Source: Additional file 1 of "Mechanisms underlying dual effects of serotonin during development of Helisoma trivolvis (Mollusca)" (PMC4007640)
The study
The whole development of this snail, up to the juvenile, takes place inside egg capsules, one embryo per capsule, many capsules per transparent egg mass. The authors incubate egg masses in drugs that act on serotonin receptors and compare the pace of development with controls, staging embryos by length, body form and type of locomotion.

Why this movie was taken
It is one of the control recordings, for comparison with drug-treated embryos. It shows a living control embryo, staged by the authors as stage 26 (middle metamorphic; 0.62-0.66 mm long in their table). The view is a single greyscale panel, apparently transmitted light, with no fluorescent marker. One whole capsule is near the centre, with parts of neighbouring capsules and their embryos around it. No clock or scale bar is visible and the frame interval is not stated; many frames in the file are repeats.

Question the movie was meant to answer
How does a control embryo at this stage move and behave inside its capsule, and what activity can be seen in its body and in the surrounding fluid?

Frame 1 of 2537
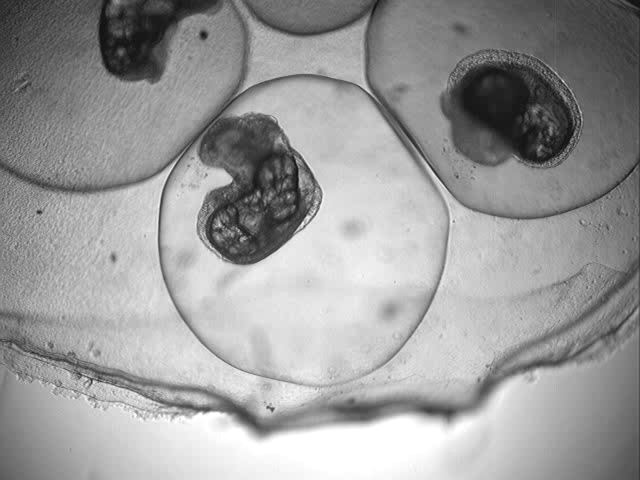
Each snail embryo here lives in its own fluid-filled capsule, bounded by a membrane and packed with others in the jelly of the egg mass. The capsule fluid is both food and surroundings: from other work, pulmonate embryos swallow its albumen and store it in large cells of the visceral mass. In Helisoma, cilia spin the younger embryo and stir the fluid, and early serotonergic neurons (ENC1) speed up their beat. As metamorphosis proceeds, rotation gives way to gliding and crawling on the capsule wall, using the ciliated and increasingly muscular foot. This untreated embryo provides the baseline against which drugs acting on serotonin receptors are judged.

The central embryo already has a snail's body plan. A granular head-foot is set off by a deep notch from a visceral mass filled with large translucent compartments, probably albumen-laden cells of the developing digestive gland. A thin clear envelope stands off the visceral mass, probably shell and mantle. The embryo still leaves most of its capsule free, so it has room to move, and its head-foot lies close to the wall, where the foot could grip. Neighbours show similar organs from other angles. One frame cannot show whether cilia, muscle or heart are active.

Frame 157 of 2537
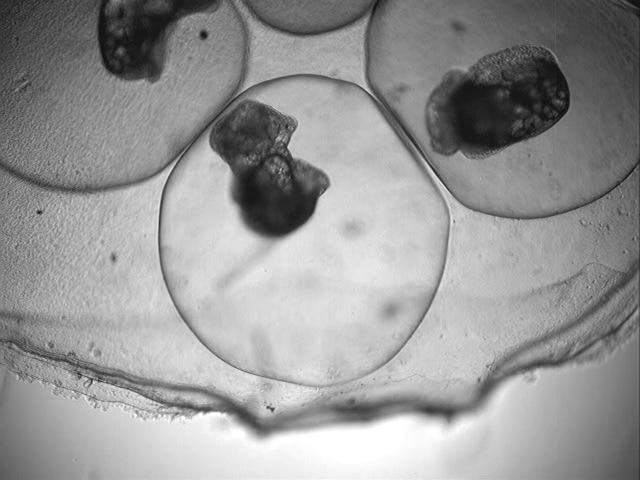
The embryo is turning in three dimensions while its head-foot stays beside the capsule wall. It barely changes at first, then the visceral mass swings out of the focal plane, so the albumen-laden compartments blur and overlap into a short, dark mass. That shortening is mostly a change of view, not a contraction. The head-foot moves only slightly along the wall and shows a different face, and a lobe, probably the mantle or shell edge, comes into profile on the flank.

The head-foot may be acting as a pivot, with foot cilia pulling it along the wall, as expected in the shift from free rotation to gliding. Muscle in the neck could also help swing the heavy visceral mass, but neither beating cilia nor a clear muscle twitch can be resolved, and wall contact is not proven.

The capsule fluid is already moving: fine specks travel on long arcs from beneath the visceral mass toward the embryo's back, the side away from the notch, and this flow fades as the body turns over. Cilia on the embryo probably drive it.

The embryo in the capsule beside it also turns, while the other partly visible one hardly moves. Each therefore seems to move independently, so drift of the egg mass is not the cause.

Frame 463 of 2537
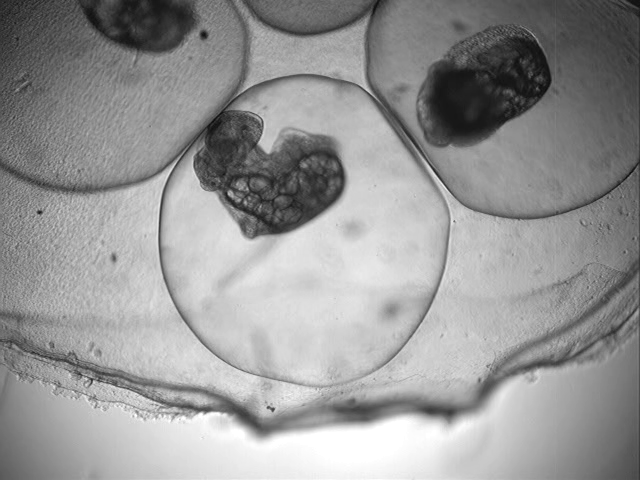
The embryo swings its visceral mass back into the focal plane, then largely holds that pose while the head-foot stays at the capsule wall. The large albumen-laden compartments return as sharp, closely packed cells, confirming that the earlier shortening was mainly a change of view. The embryo is now seen from its opposite side, with the notch opening the other way. This start-and-stop pattern fits an anchored animal better than steady free rotation, although adhesion remains unproven. A small dark spot inside a clear round vesicle shows in the head-foot late on, probably a developing eye.

Late in the interval the head-foot turns and bulges differently along the wall while the visceral mass barely shifts, so neck or foot muscle may work alongside ciliary gliding; the muscle itself is not seen.

The fluid circulates throughout, even while the body is nearly still: fine specks sweep on concentric arcs from the notch side, round the end of the visceral mass, to the back. Settling cannot produce such arcs, so cilia on the embryo are the likely pump. Because the embryo has turned over, the direction is now opposite to that seen at the start. A loose particle cluster also passes near the head-foot. The neighbours change pose on their own schedules, one early and the other mostly late.

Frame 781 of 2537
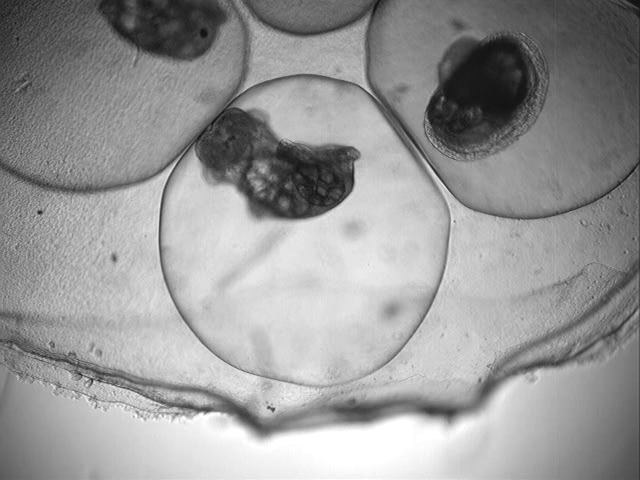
The embryo again pauses, then rolls, with its head-foot still beside the same stretch of capsule wall. For most of the interval it only rocks slightly, and the albumen-laden cells can be seen to form two clusters separated by denser tissue, probably lobes of the developing digestive gland. Then it turns quickly about its length: the deep notch disappears from profile, the clusters overlap, and a flap with a pointed corner, probably the mantle or shell margin, comes into view. The head-foot also shows a new face with a faint dark spot, possibly an eye or the mouth. Because both halves turn, foot cilia or muscle could drive the roll; neither is resolved.

Fine specks keep circling in one sense, from the notch side round the end of the visceral mass to the back, both before and during the roll. The pump therefore runs through pauses, as cilia would. A looser particle group appears on the far side from the head-foot around the start of the roll and is gone by its end.

One neighbour turns steadily through more than a right angle, while the other stays still until late, so control embryos differ in their rhythm of movement.

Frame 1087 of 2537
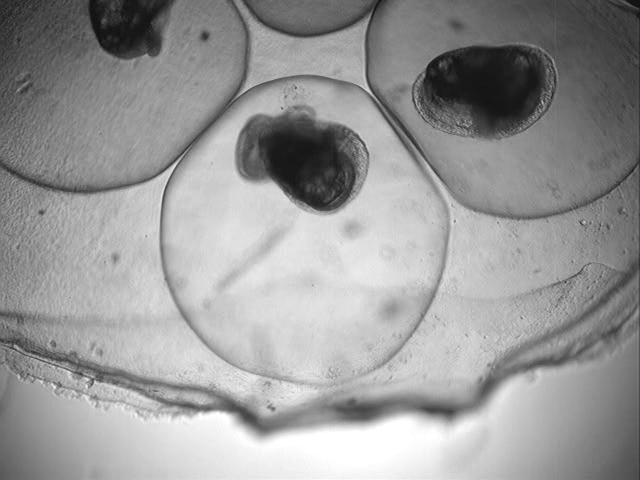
The embryo leaves its long-held position and swings its head-foot away from that stretch of capsule wall. It first rocks in place, briefly spreading the mantle or shell margin into profile and then turning back. The visceral mass next tips gradually into a shorter, denser view, and only late does the head-foot come inward and partly overlap it. The earlier pivot was therefore at most a temporary hold; the foot may now glide on capsule wall above or below the focal plane. The compact form is probably largely end-on viewing, though withdrawal by the columellar muscle could contribute. A granular rim, probably shell and mantle, now borders the visceral mass.

Particles gather in the notch beside the mantle margin, then travel as a loose group past the head-foot toward the wall. Staying together suggests a local current, probably ciliary or from body movement, or shared mucus; their source is unclear.

One neighbour turns early and then mostly rests, while the other turns late.

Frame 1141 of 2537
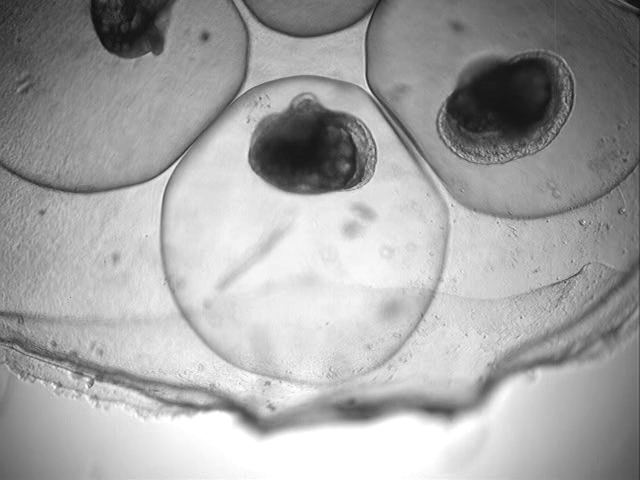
The embryo keeps rolling, smoothly now rather than in jerks. Its visceral mass lifts toward the capsule wall, while the pale head-foot lobe slides behind or above the dense tissue until the body looks like a compact oval. A small rounded lobe, part of the foot or mantle margin, stays close to the wall throughout and ends slightly nearer to it. A slow turn around one nearly fixed part fits foot cilia gliding on the wall better than a muscular jerk, though columellar retraction could also help to hide the head-foot.

The particles above that lobe thin out, then reappear on its other side, and a blurred clump emerges from beneath the visceral mass and drifts slightly away. Material moving at opposite ends of the body supports fluid stirring by cilia or by the roll itself; whether the clump is debris, mucus or waste cannot be told.

One neighbour shifts slowly, then tilts markedly late on, while the other turns only a little.

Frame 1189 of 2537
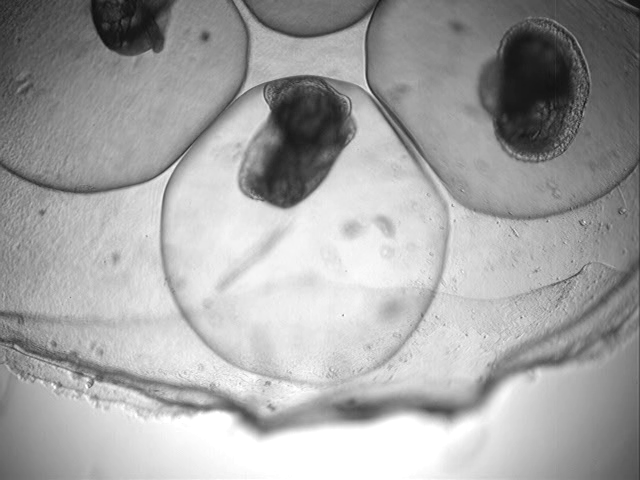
The embryo turns its body away from the capsule wall while its probable head-foot comes into view against it. The visceral mass swings from lying along the wall to pointing into the fluid, and the granular mantle or shell rim turns out of profile. The small lobe already beside the wall proves to be one corner of a broad, thin-edged cap that follows the wall, probably the foot and head margin. This makes foot more likely than mantle for that lobe.

The swing comes in uneven steps, and the cap broadens mostly at the end. Foot cilia or muscle gripping the wall could supply the leverage. The return of a long body with a waist supports end-on viewing as the cause of the earlier compact form, although a withdrawn head-foot re-extending remains possible.

In the fluid, the blurred clump drifts slowly and turns, carried by weak flow. The dark spot next to it has not moved since the movie began, so it is a fixed feature, not part of the clump. One neighbour turns upright and shifts across its capsule, while the other barely moves, so activity remains unsynchronised.

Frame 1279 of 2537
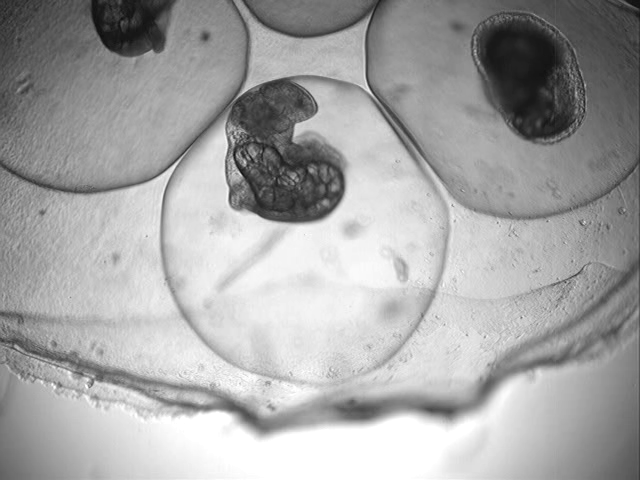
The embryo rolls about its long axis until it is seen in profile, while its head-foot slides a short way along the capsule wall. The broad cap narrows into a rounded lobe, the deep notch reopens, and the albumen-laden cells sharpen into packed compartments along a curved visceral mass. Smooth turning with continued closeness to the wall fits ciliary gliding by the foot, though neck muscle may add to the final hooked shape. The cap joins directly to this lobe, strengthening its identification as head-foot. The blurred fold in the notch is possibly mantle edge.

The fluid currents reorganise as the body turns. A particle cluster passes down beside the visceral mass, turns outward, then travels back up, blurring as it leaves focus; such a reversal argues against settling. As the notch returns to profile, fine specks resume circling from the notch side round the visceral mass to the back, so the current seems tied to how the embryo faces, as expected if cilia on its surface drive it. The clump drifts toward the wall, faster late on.

One neighbour tilts late; the other hardly moves.

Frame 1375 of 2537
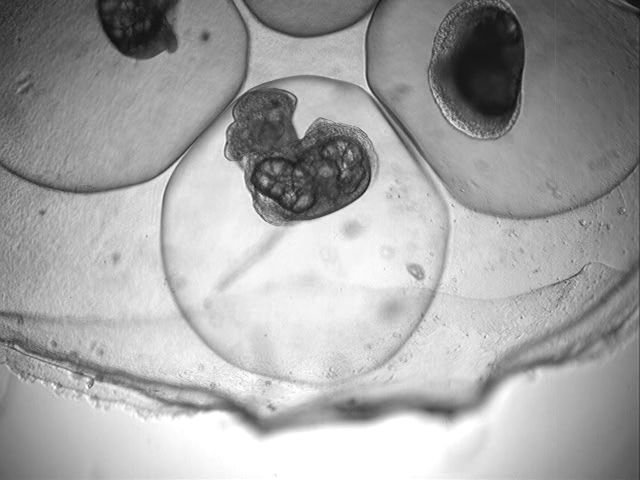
The embryo rolls about its long axis again, then pauses with its head-foot still beside the same part of the capsule wall. It moves little at first; then the head-foot narrows in profile, and the albumen-laden cells separate into two clusters, again consistent with lobes of the developing digestive gland. The blurred fold in the notch sharpens into a granular rim capping one end of the visceral mass, supporting its identification as mantle or shell edge. Because head-foot and visceral mass turn together, foot cilia are a likely driver, with muscle possibly helping to bend the neck.

The fluid flows in layers. Fine specks keep circling from the notch side round the visceral mass to the back, while the particle cluster goes the other way: it passes out of focus beneath the visceral mass, crosses to the notch side and sharpens there. It probably rides a return flow at another depth, as in a closed circulation pumped by cilia. The clump drifts toward the wall while tumbling.

One neighbour turns in a single direction through more than a right angle, probably driven by cilia; the other barely shifts.

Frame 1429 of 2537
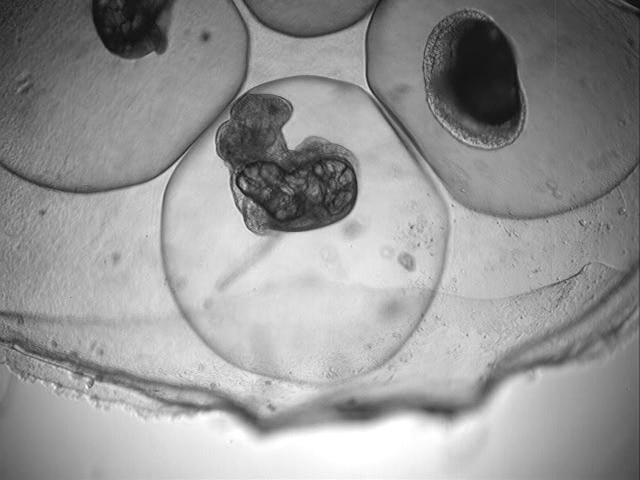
The embryo slowly slides its head-foot along the capsule wall while rolling slightly, so it was not fully at rest. Its head-foot and visceral mass drift the same way, gradually at first and faster late on. The steady start fits gliding on foot cilia. The notch also opens wider and the neck draws out more slender, partly from the roll but perhaps also from neck muscle extending. The two clusters of albumen-laden cells now meet in profile, so their earlier separation depended partly on viewing angle. A small dark spot stays in the rounded head lobe, strengthening its identification as an eye.

The loose particle cluster that had crossed beneath the embryo now travels down beside the visceral mass, the same way as the fine specks circling the capsule, so it has probably entered that current. The clump moves back up, tumbles nearly in place, shifts inward and then swings out again. Such mismatch suggests uneven flow at different depths, though a mucus tether could restrain the clump.

One neighbour tilts, mostly late; the other barely moves.

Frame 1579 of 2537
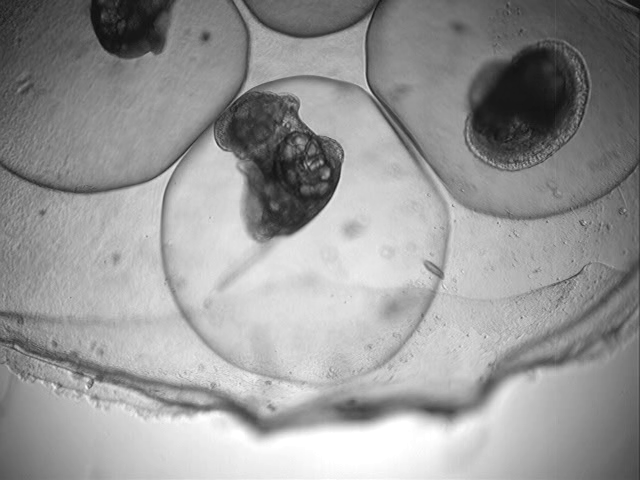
The embryo barely moves at first, then rolls quickly and settles in a new pose, its head-foot still beside the same stretch of wall. The deep notch shallows, the albumen-laden cells blur and turn edge-on, and one cluster returns sharply as the visceral mass swings to point into the fluid. The head-foot also turns, showing a ruffled margin, so the whole animal probably rolled on its foot by cilia, perhaps aided by neck muscle.

The fluid keeps moving while the embryo is nearly still: fine specks circle and loose particles sweep down past the clump in the same sense, which favours ciliary stirring. As the roll turns the embryo over, the specks slow, and some begin to turn back by the end. The current therefore depends on which way the body faces, as a ciliated surface carried with it would produce. The clump returns inward and goes out again, alternating between a ring and a thin rod, as a flat body tumbling in uneven flow would.

One neighbour turns through roughly a right angle, fastest late, revealing a pale lobe, probably head-foot; the other barely moves.

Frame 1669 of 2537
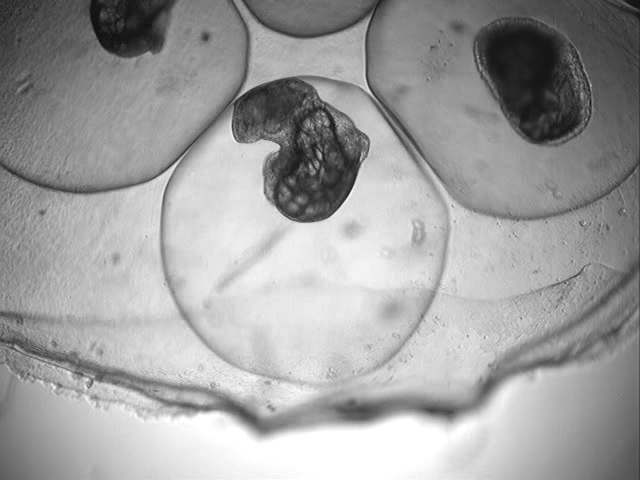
The embryo bends at its neck as well as rolling, so muscle is probably now helping the foot cilia. It first rolls into profile: the deep notch reopens, the second cluster of albumen-laden cells comes into focus, and the head-foot creeps steadily along the wall, as expected of ciliary gliding. Then the head-foot nearly stops while the visceral mass swings in an arc into the fluid and slows to a halt. Unequal movement of the two halves suggests neck or columellar muscle, although an out-of-plane roll about the foot could add to it. Intervening cells now join the two clusters into one curved band, probably connected lobes of the digestive gland, flanked by granular mantle or shell edge.

The notch now faces the other way, and fine specks on the embryo's back side travel in the reverse direction too. Relative to the body the current is unchanged, which points to cilia on the embryo as its pump. The clump leaves the wall early, then only drifts and turns slowly despite the embryo's swing, so body movement stirs that region weakly.

One neighbour turns steadily, hiding its pale lobe, while particles gather in its own fluid, probably carried by its currents; the other hardly moves.

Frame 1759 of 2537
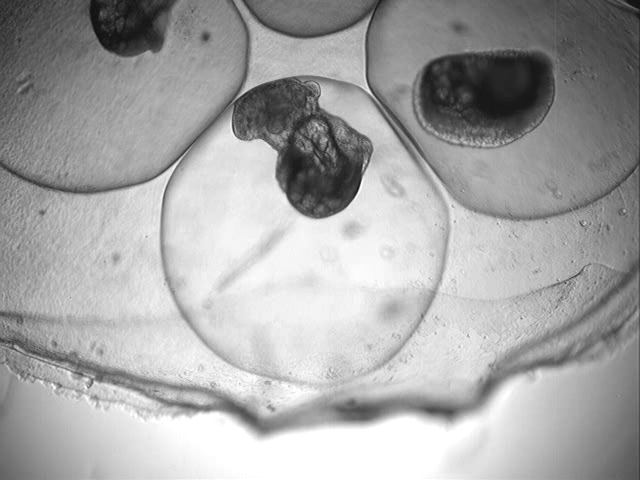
The neighbour now shows what a less anchored embryo does: it rotates steadily and travels around its capsule. Its end with translucent, probably albumen-laden, cells swings in one direction through about two-thirds of a turn while the whole body circles. A particle cloud circles its body in the same direction, from one flank to the other, strengthening the earlier idea that its fluid circulates. Cilia probably power this rotation, and fluid dragged by the body may add to the flow; muscle would be expected to give jerkier turning.

The central embryo keeps its head-foot beside the wall and rolls its visceral mass gradually. The deep notch flattens and the body shortens, mainly from the change of view. Late on, a small clear lobe emerges at the head-foot margin, perhaps foot edge or a developing tentacle; unfolding by muscle and rotation into profile look alike here. As the notch leaves profile, specks below the visceral mass begin to part, moving up both flanks instead of circling one way. The clump drifts steadily up along the wall.

Particles also come and go beside the other, nearly still neighbour, favouring ciliary stirring without body movement.

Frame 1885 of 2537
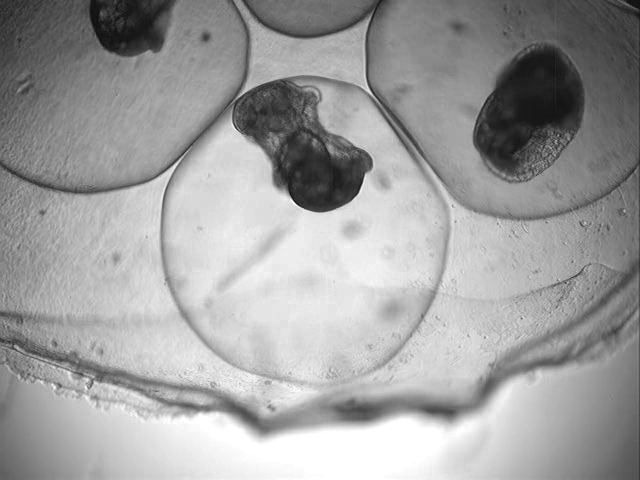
The neighbour that had been circling now pauses, so its rotation comes in bouts. It turns quickly through roughly 40 degrees while moving across its capsule, nearly holds that pose, then late on rolls about its long axis. The roll turns its granular rim into a broad textured patch, so the rim is the edge of a sheet, probably mantle or young shell. Ciliary drive may vary between bouts, or brief contact with the wall may restrain the body; neither can be seen.

The central embryo rolls gradually with its head-foot still at the wall. Its mantle corner rounds into a lobe and its albumen-laden cells overlap into a denser mass. The small clear lobe remains at the head-foot, so it is a lasting structure, still either foot edge or tentacle.

Specks beyond the visceral mass part and move up both flanks, and particles briefly sweep into the fluid between head-foot and mantle. With the notch out of profile, this two-sided flow is what a ciliary current carried by the body could look like when seen more nearly face-on. The clump turns and drifts inward. The other neighbour barely moves.

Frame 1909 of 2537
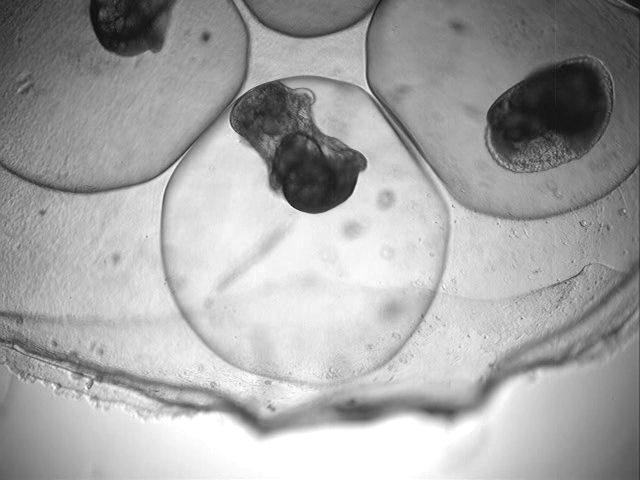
The neighbour that had paused now swings back into rotation, so its stop was brief. It turns by roughly 30 degrees and shifts across its capsule, slowly at first and then faster. The smooth acceleration, with no sudden change of body shape, fits cilia regaining drive or a light wall contact being released; muscle is less likely, but none of these is seen directly. As it rolls, its granular sheet stretches along the flank, and a thin rim appears around the far end of the dense visceral mass. The sheet therefore probably wraps much of this mass, as mantle with young shell would.

The central embryo hardly changes pose: its head-foot creeps slightly along the wall and its visceral mass follows, consistent with slow ciliary gliding. Nearby, the clump flips from a narrow to a round view and drifts away from the mantle corner. Weak flow therefore persists during this quiet spell. The other neighbour stays still.

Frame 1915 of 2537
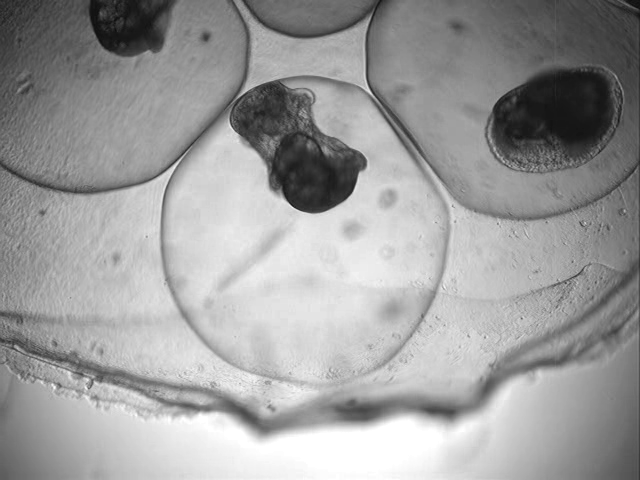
The more freely moving neighbour keeps rotating: it turns a little further and shifts across its capsule toward the far wall, while rolling about its long axis. Its outline barely changes, so cilia carrying the whole body explain this better than muscle bending it, though no cilia are resolved. The roll turns the granular sheet more edge-on: its broad patch flattens into a band along the flank, and the thin rim at the far end of the visceral mass thickens and gains the same texture. The two now look like one continuous covering, strengthening the idea that mantle with young shell wraps much of the visceral mass.

The central embryo holds its pose over this short interval, head-foot at the wall and small clear lobe unchanged. Only the clump beside it turns slightly, from a round to an oval view, so weak flow probably continues without visible body movement. The other neighbour stays still.

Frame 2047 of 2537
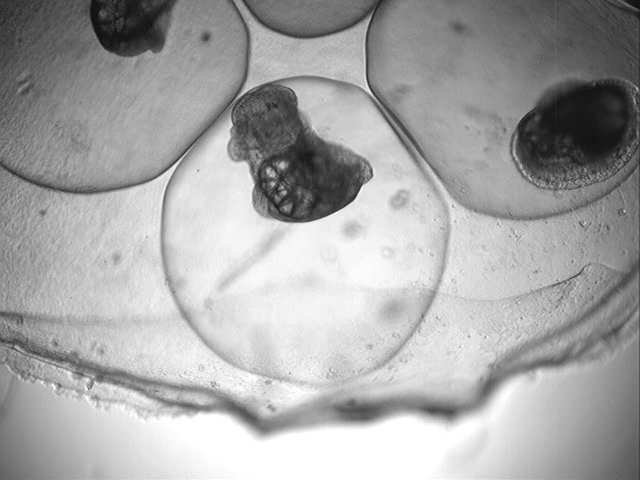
The central embryo rolls about its long axis with its head-foot still at the wall, creeping at first and fastest at the end. Albumen-laden cells gradually sharpen along one side of the visceral mass as its dense face turns away. The slow start fits ciliary gliding; the late bend at the neck may add muscle. The small clear lobe fades from one flank of the head-foot as a similar lobe grows prominent on the other. Both show briefly together, so this is probably a pair, making tentacles likelier, although two edges of the foot remain possible.

During the slow phase, particles twice gather between head-foot and mantle and disperse, while the clump drifts toward the mantle corner and out again, favouring ciliary stirring.

The freer neighbour tilts early, nearly holds its pose, then turns again toward the far wall. During that hold, particles travel past its body and across its capsule, so its current does not depend on body rotation. The other neighbour barely moves.

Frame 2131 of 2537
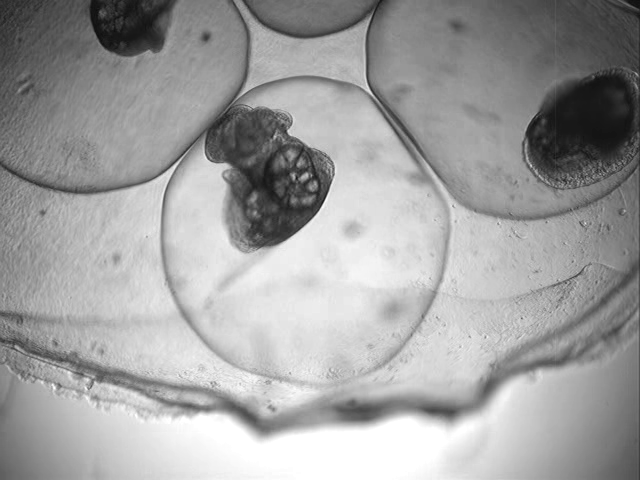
The central embryo rolls without an obvious pause through roughly half a turn about its long axis, while its head-foot creeps along the capsule wall. The deep notch opens on one flank, then closes as a notch appears on the opposite flank. The albumen-laden cells and mantle corner also exchange sides, as expected if the same animal is now seen from behind. Such sustained turning of the whole body fits cilia better than a muscle twitch, though muscle may adjust the neck, which looks sharply folded midway and straighter at the end.

Midway, a granular rim borders most of the visceral mass, so mantle with young shell probably wraps it here as in the neighbour. Clear lobes lie on both sides of the head-foot at the end, keeping paired tentacles likely.

The few specks that can be followed stream one way during most of the roll and slow as the embryo turns over. The clump goes the other way, to the wall and up along it, losing focus, so it probably lies in a return flow at another depth. The freer neighbour only edges toward its far wall, with particles passing briefly beside it; the other barely moves.

